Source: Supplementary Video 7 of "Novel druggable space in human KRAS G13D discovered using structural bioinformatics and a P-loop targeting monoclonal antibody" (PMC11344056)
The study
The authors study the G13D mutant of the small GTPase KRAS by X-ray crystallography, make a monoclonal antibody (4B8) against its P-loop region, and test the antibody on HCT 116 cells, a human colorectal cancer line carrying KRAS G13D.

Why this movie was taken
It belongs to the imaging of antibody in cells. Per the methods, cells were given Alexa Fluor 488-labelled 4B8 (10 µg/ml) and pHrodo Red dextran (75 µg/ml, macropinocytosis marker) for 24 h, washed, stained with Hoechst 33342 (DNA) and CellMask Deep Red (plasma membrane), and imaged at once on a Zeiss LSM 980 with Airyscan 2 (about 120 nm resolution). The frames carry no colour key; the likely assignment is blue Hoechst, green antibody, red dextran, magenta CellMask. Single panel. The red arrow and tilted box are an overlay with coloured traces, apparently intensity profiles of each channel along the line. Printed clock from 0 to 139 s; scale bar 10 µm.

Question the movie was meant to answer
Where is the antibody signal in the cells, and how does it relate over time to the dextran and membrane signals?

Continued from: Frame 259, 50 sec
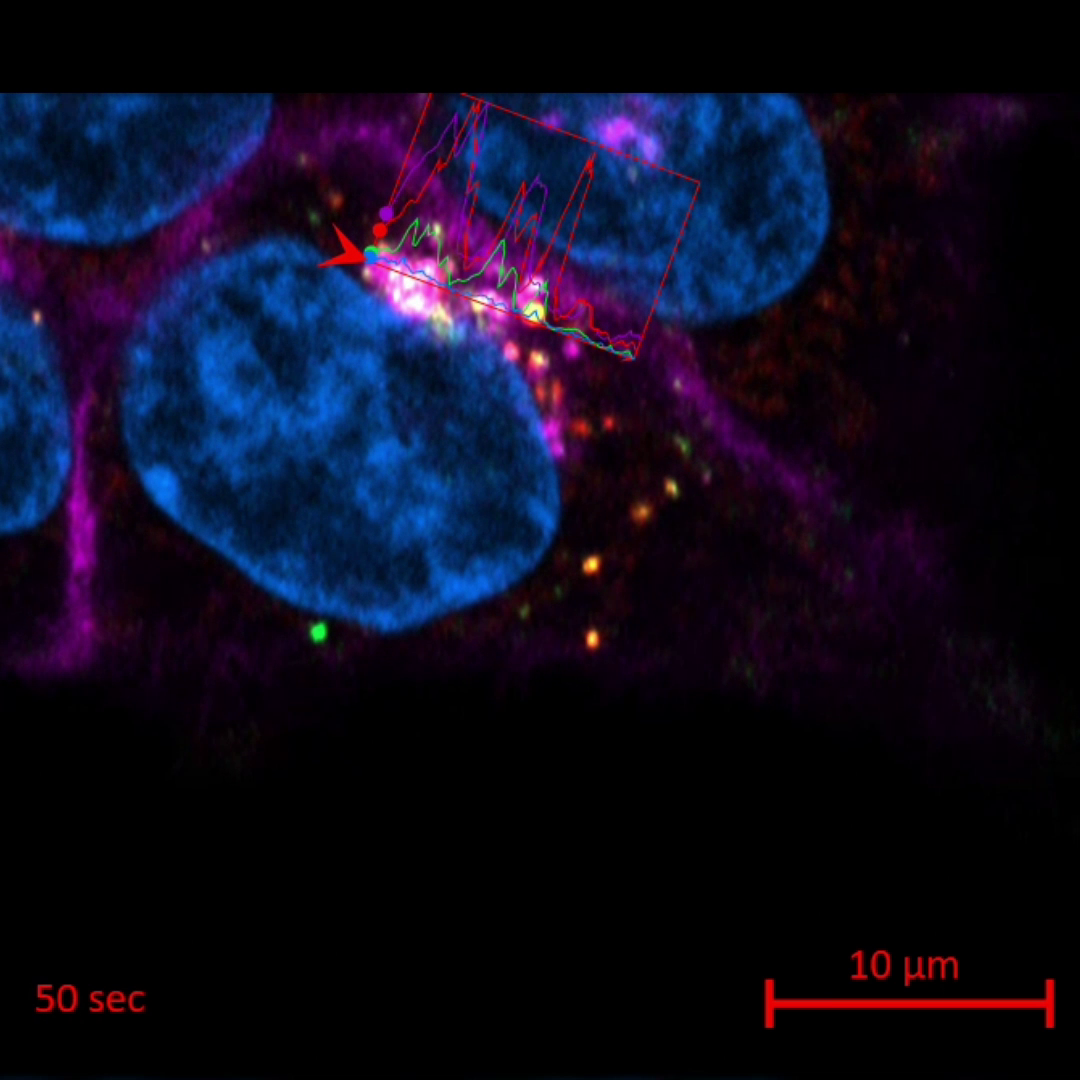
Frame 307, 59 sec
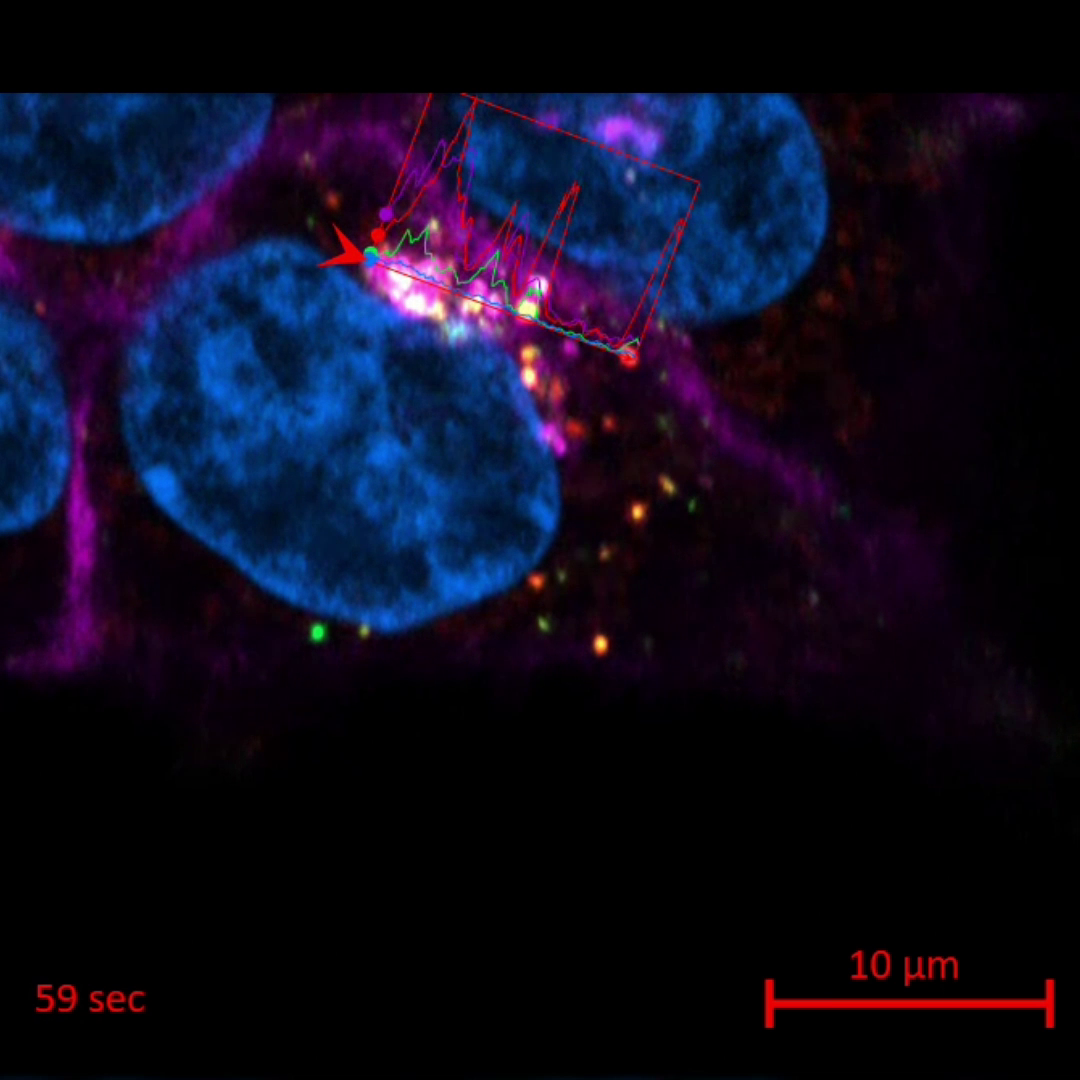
One peripheral vesicle carrying both cargoes, probably the one that had just stepped outward, reverses and travels about 2 µm to the nuclear rim, fastest at roughly 0.3 µm/s between 51 and 54 s. A switch to dynein could explain this, but the run brings it little nearer the perinuclear store, so its motor polarity cannot be read from direction alone. Its antibody signal weakens relative to dextran by the end; focus change, acidification brightening pHrodo, or sorting are all possible.

Beside the nucleus, one vesicle swings about 1 µm around its double-labelled neighbour. They come close but remain resolvable, so fusion is not shown. A dextran-rich vesicle reaches the far end of the profile from about 54 s, raising a tall dextran peak with little antibody, so dextran-positive compartments need not contain much 4B8. The profiled vesicle shifts only slightly, its paired peaks intact. The juxtanuclear antibody punctum stays parked, and no cytosolic release is evident.

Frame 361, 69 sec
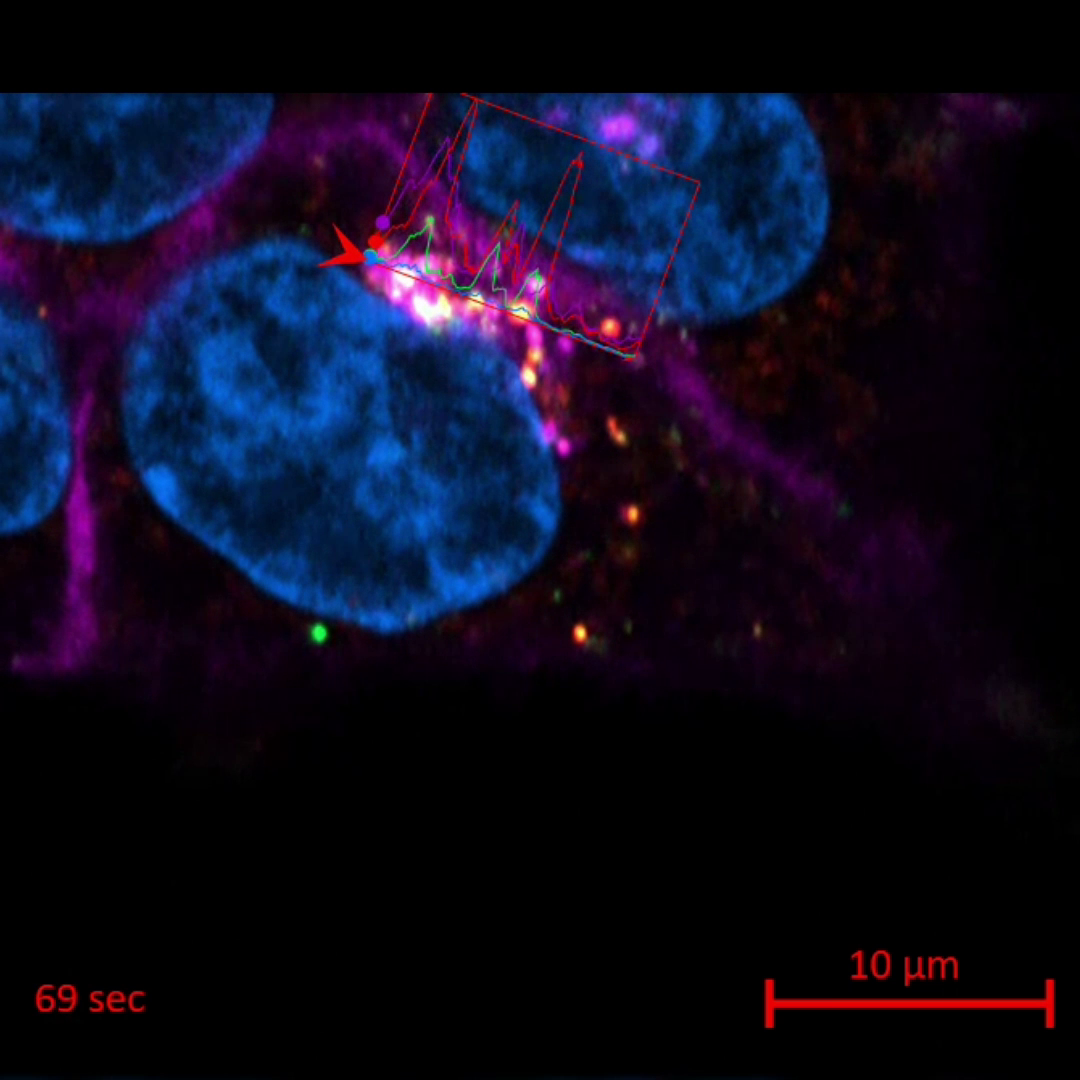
Several endosomes switch from pausing to motor-driven transport at about the same time, but not in bulk flow, because a nearby double-labelled vesicle and the juxtanuclear 4B8 punctum stay put. One peripheral vesicle carrying both cargoes travels about 2.5 µm toward the perinuclear store, mostly after 64 s, probably pulled by dynein. It ends against a small, nearly stationary dextran-rich vesicle, forming an elongated pair; this could be docking or early fusion, but mixing of contents is not shown. Another double-labelled vesicle near the free edge pauses until about 64 s, then shifts roughly 1 µm toward the nucleus.

The vesicle that reached the nuclear rim creeps farther along it, dims and is lost, probably passing over or under the nucleus. The dextran-rich vesicle at the profile's far end stays until 67 s, then jumps over 1 µm, taking its dextran peak off the line. Its antibody signal, weak while it was parked, is clear after the jump; better focus, added cargo or an overlapping antibody vesicle could explain the gain. The profiled vesicle stays nearly parked with paired peaks; no cytosolic release is evident.

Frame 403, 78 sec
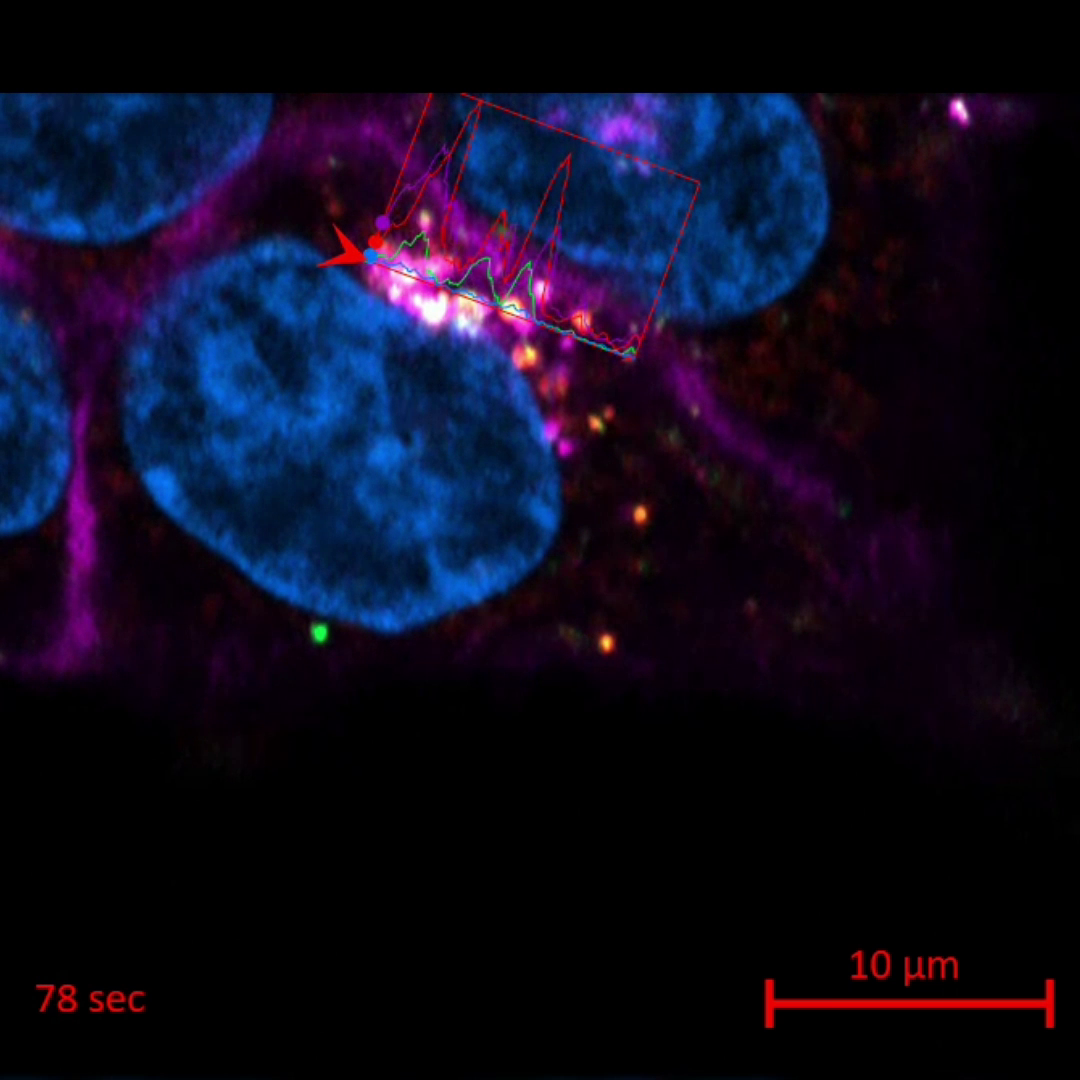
Two endosomes set off at nearly the same moment but on different courses, again pointing to individually engaged motors rather than bulk flow. The double-labelled vesicle near the free edge waits until about 73 s, then runs roughly 1 µm away from the nucleus, undoing its last inward step. The dextran-rich vesicle above the profile's far end moves about 1 µm toward the perinuclear store, mostly between 74 and 76 s.

Beside the nucleus, two vesicles carrying 4B8 and dextran draw together until they touch. At 78 s they are still two lobes with different cargo: the outer one remains rich in antibody, while the one against the nucleus looks poorer in it. Contact or docking is therefore shown, but not fusion. The elongated pair formed earlier now resolves into an antibody-bearing and a dextran-rich spot, so that contact also looks more like docking than fusion.

In the neighbouring cell, a vesicle carrying strong CellMask and both cargoes enters the field by 71 s. The profiled vesicle shifts about 0.4 µm toward the store with paired 4B8 and dextran peaks; the juxtanuclear punctum stays parked, and no cytosolic release is evident.

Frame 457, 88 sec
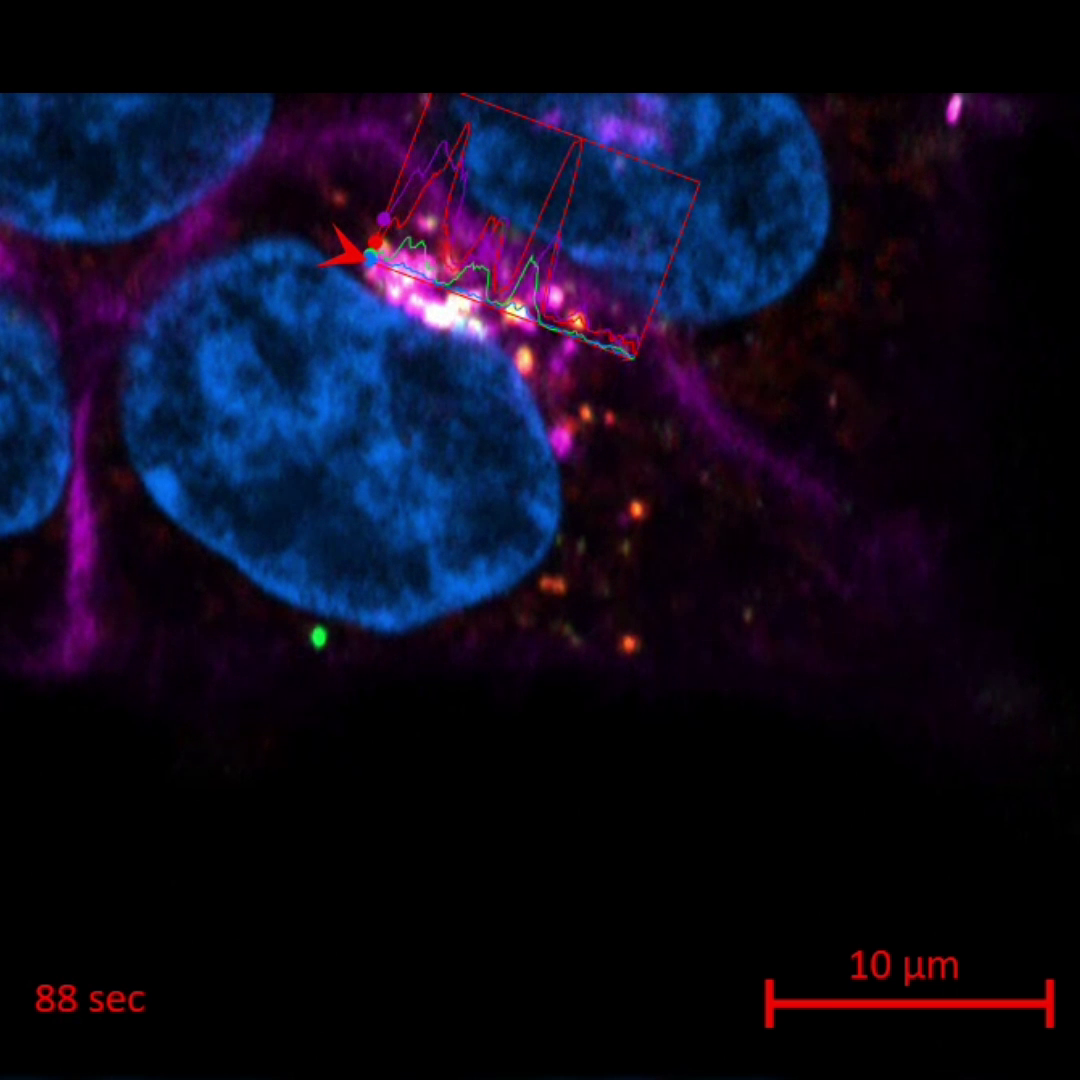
The endosome population stays in short-range, stop-and-go motion. A dextran-rich body with little antibody emerges at the nuclear rim at about 84 s and lies roughly 1 µm outward by 88 s, mostly after 86 s. It could be the vesicle lost near the rim earlier, returning from above or below the nucleus, but identity is unproven. Its two-part outline may be a docked pair or a moving vesicle caught at different positions. The double-labelled vesicle near the free edge creeps about 0.8 µm farther outward.

The pair that had been elongated separates more clearly, to nearly 1 µm, supporting temporary contact. The touching vesicles beside the nucleus stay two-lobed until about 81 s, then look like one elongated body from 82 to 83 s; fusion is possible, but so is overlap along the viewing axis. Nearby, two CellMask-rich spots become one by about 82 s, through fusion or overlap.

The profiled vesicle is nearly parked at the perinuclear store with paired 4B8 and dextran peaks. The juxtanuclear antibody punctum also stays put, with no evident cytosolic release.

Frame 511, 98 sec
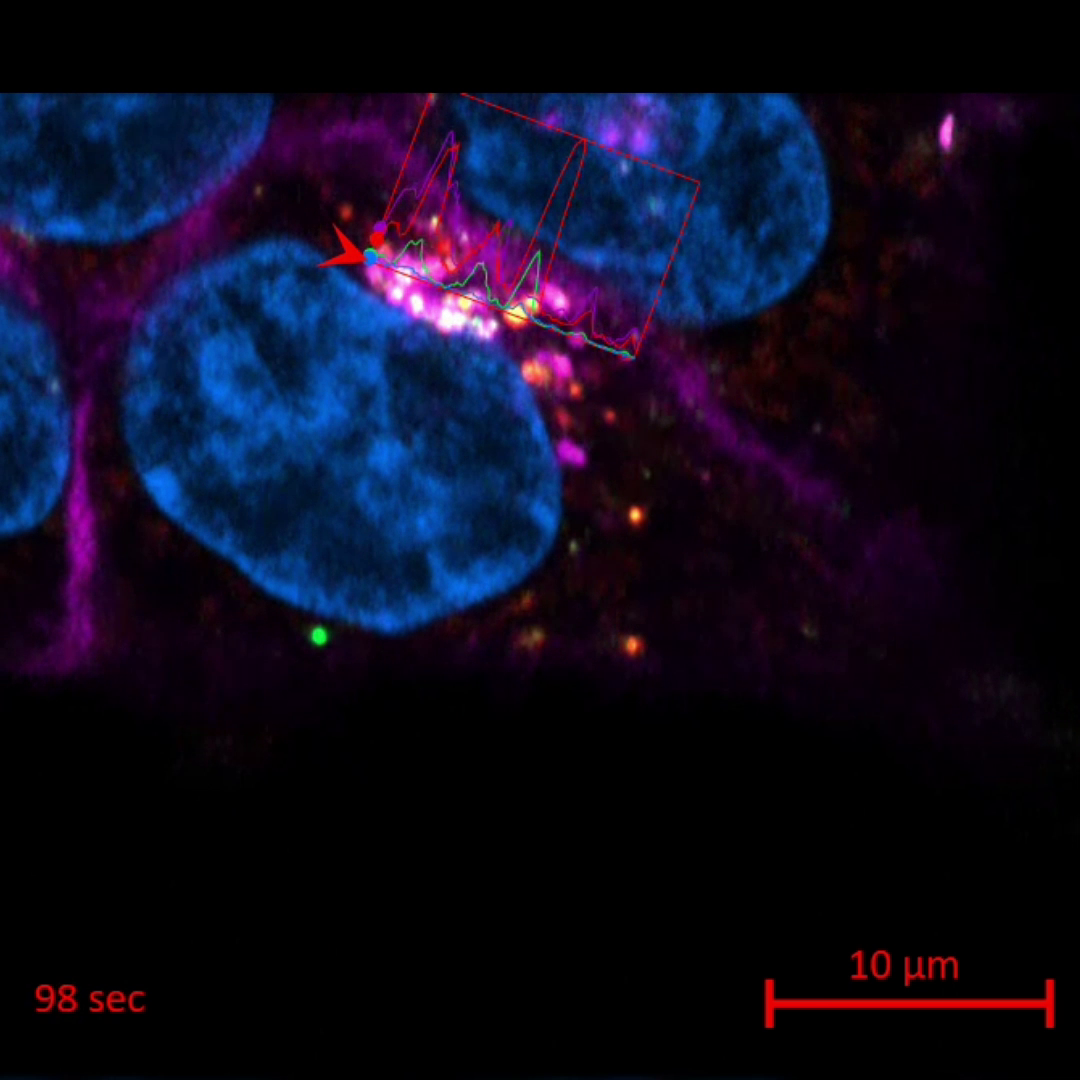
Contacts between endosomes keep proving reversible, as expected for vesicles that crowd, touch and separate without visibly fusing. The elongated body beside the nucleus shows two adjacent spots from about 93 s, so its single outline since 82 s was probably overlap or docking. A CellMask-rich vesicle moves in beside it at the same time, so the second spot could also be a newcomer.

The dextran-rich body from the nuclear rim runs about 1 µm outward by 91 s, with a step near 0.7 µm/s, and now shows clear 4B8; better focus or a second vesicle could explain the gain. It pauses, then from about 93 s probably turns toward the free edge, covering about 2 µm along a new path while dimming. A switch of motor or track could turn it, and loss of focus could dim it. A smaller double-labelled vesicle probably moves about 1 µm toward the perinuclear store, while two peripheral ones stay nearly parked, again arguing against bulk flow. In the neighbouring cell, the CellMask-rich vesicle carrying both cargoes shifts about 0.9 µm, mostly after 93 s.

The profiled vesicle edges only about 0.2 µm, with 4B8 and dextran still paired. The juxtanuclear punctum stays put, and no cytosolic release is evident.

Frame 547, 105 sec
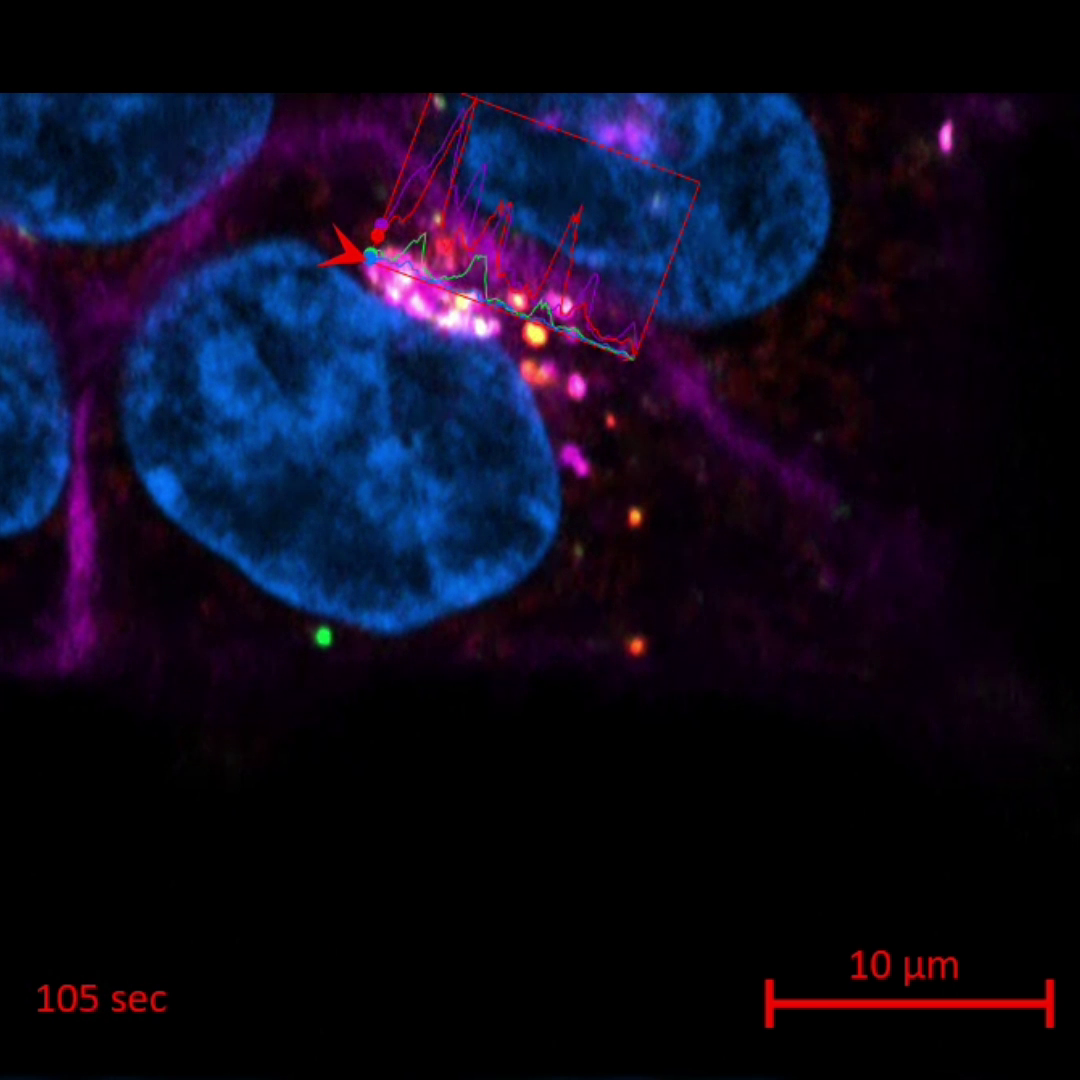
The profiled vesicle now leaves the perinuclear store, the clearest outward run it has made. It travels about 1 µm away along the nuclear edge, mostly after 100 s, probably because kinesin engaged or a tether released. Its 4B8 and dextran peaks shift together, then both shrink as it slips off the sampling line. The vesicle itself stays bright for both cargoes, so the falling 4B8 peak is not evidence of antibody release. Its departure exposes a smaller double-labelled vesicle left nearer the store, so some earlier profile signal may have come from two adjacent compartments.

Farther along the nuclear edge, a CellMask-rich vesicle moves about 1 µm outward, mostly after 103 s, separating from its dextran-rich neighbour, which barely moves. Another CellMask-rich body becomes two-lobed; if this is the spot that appeared to merge by 82 s, overlap or docking now seems likelier than fusion.

Two peripheral double-labelled vesicles stay nearly parked, and the juxtanuclear antibody punctum shifts only about 0.2 µm, again arguing against bulk flow.

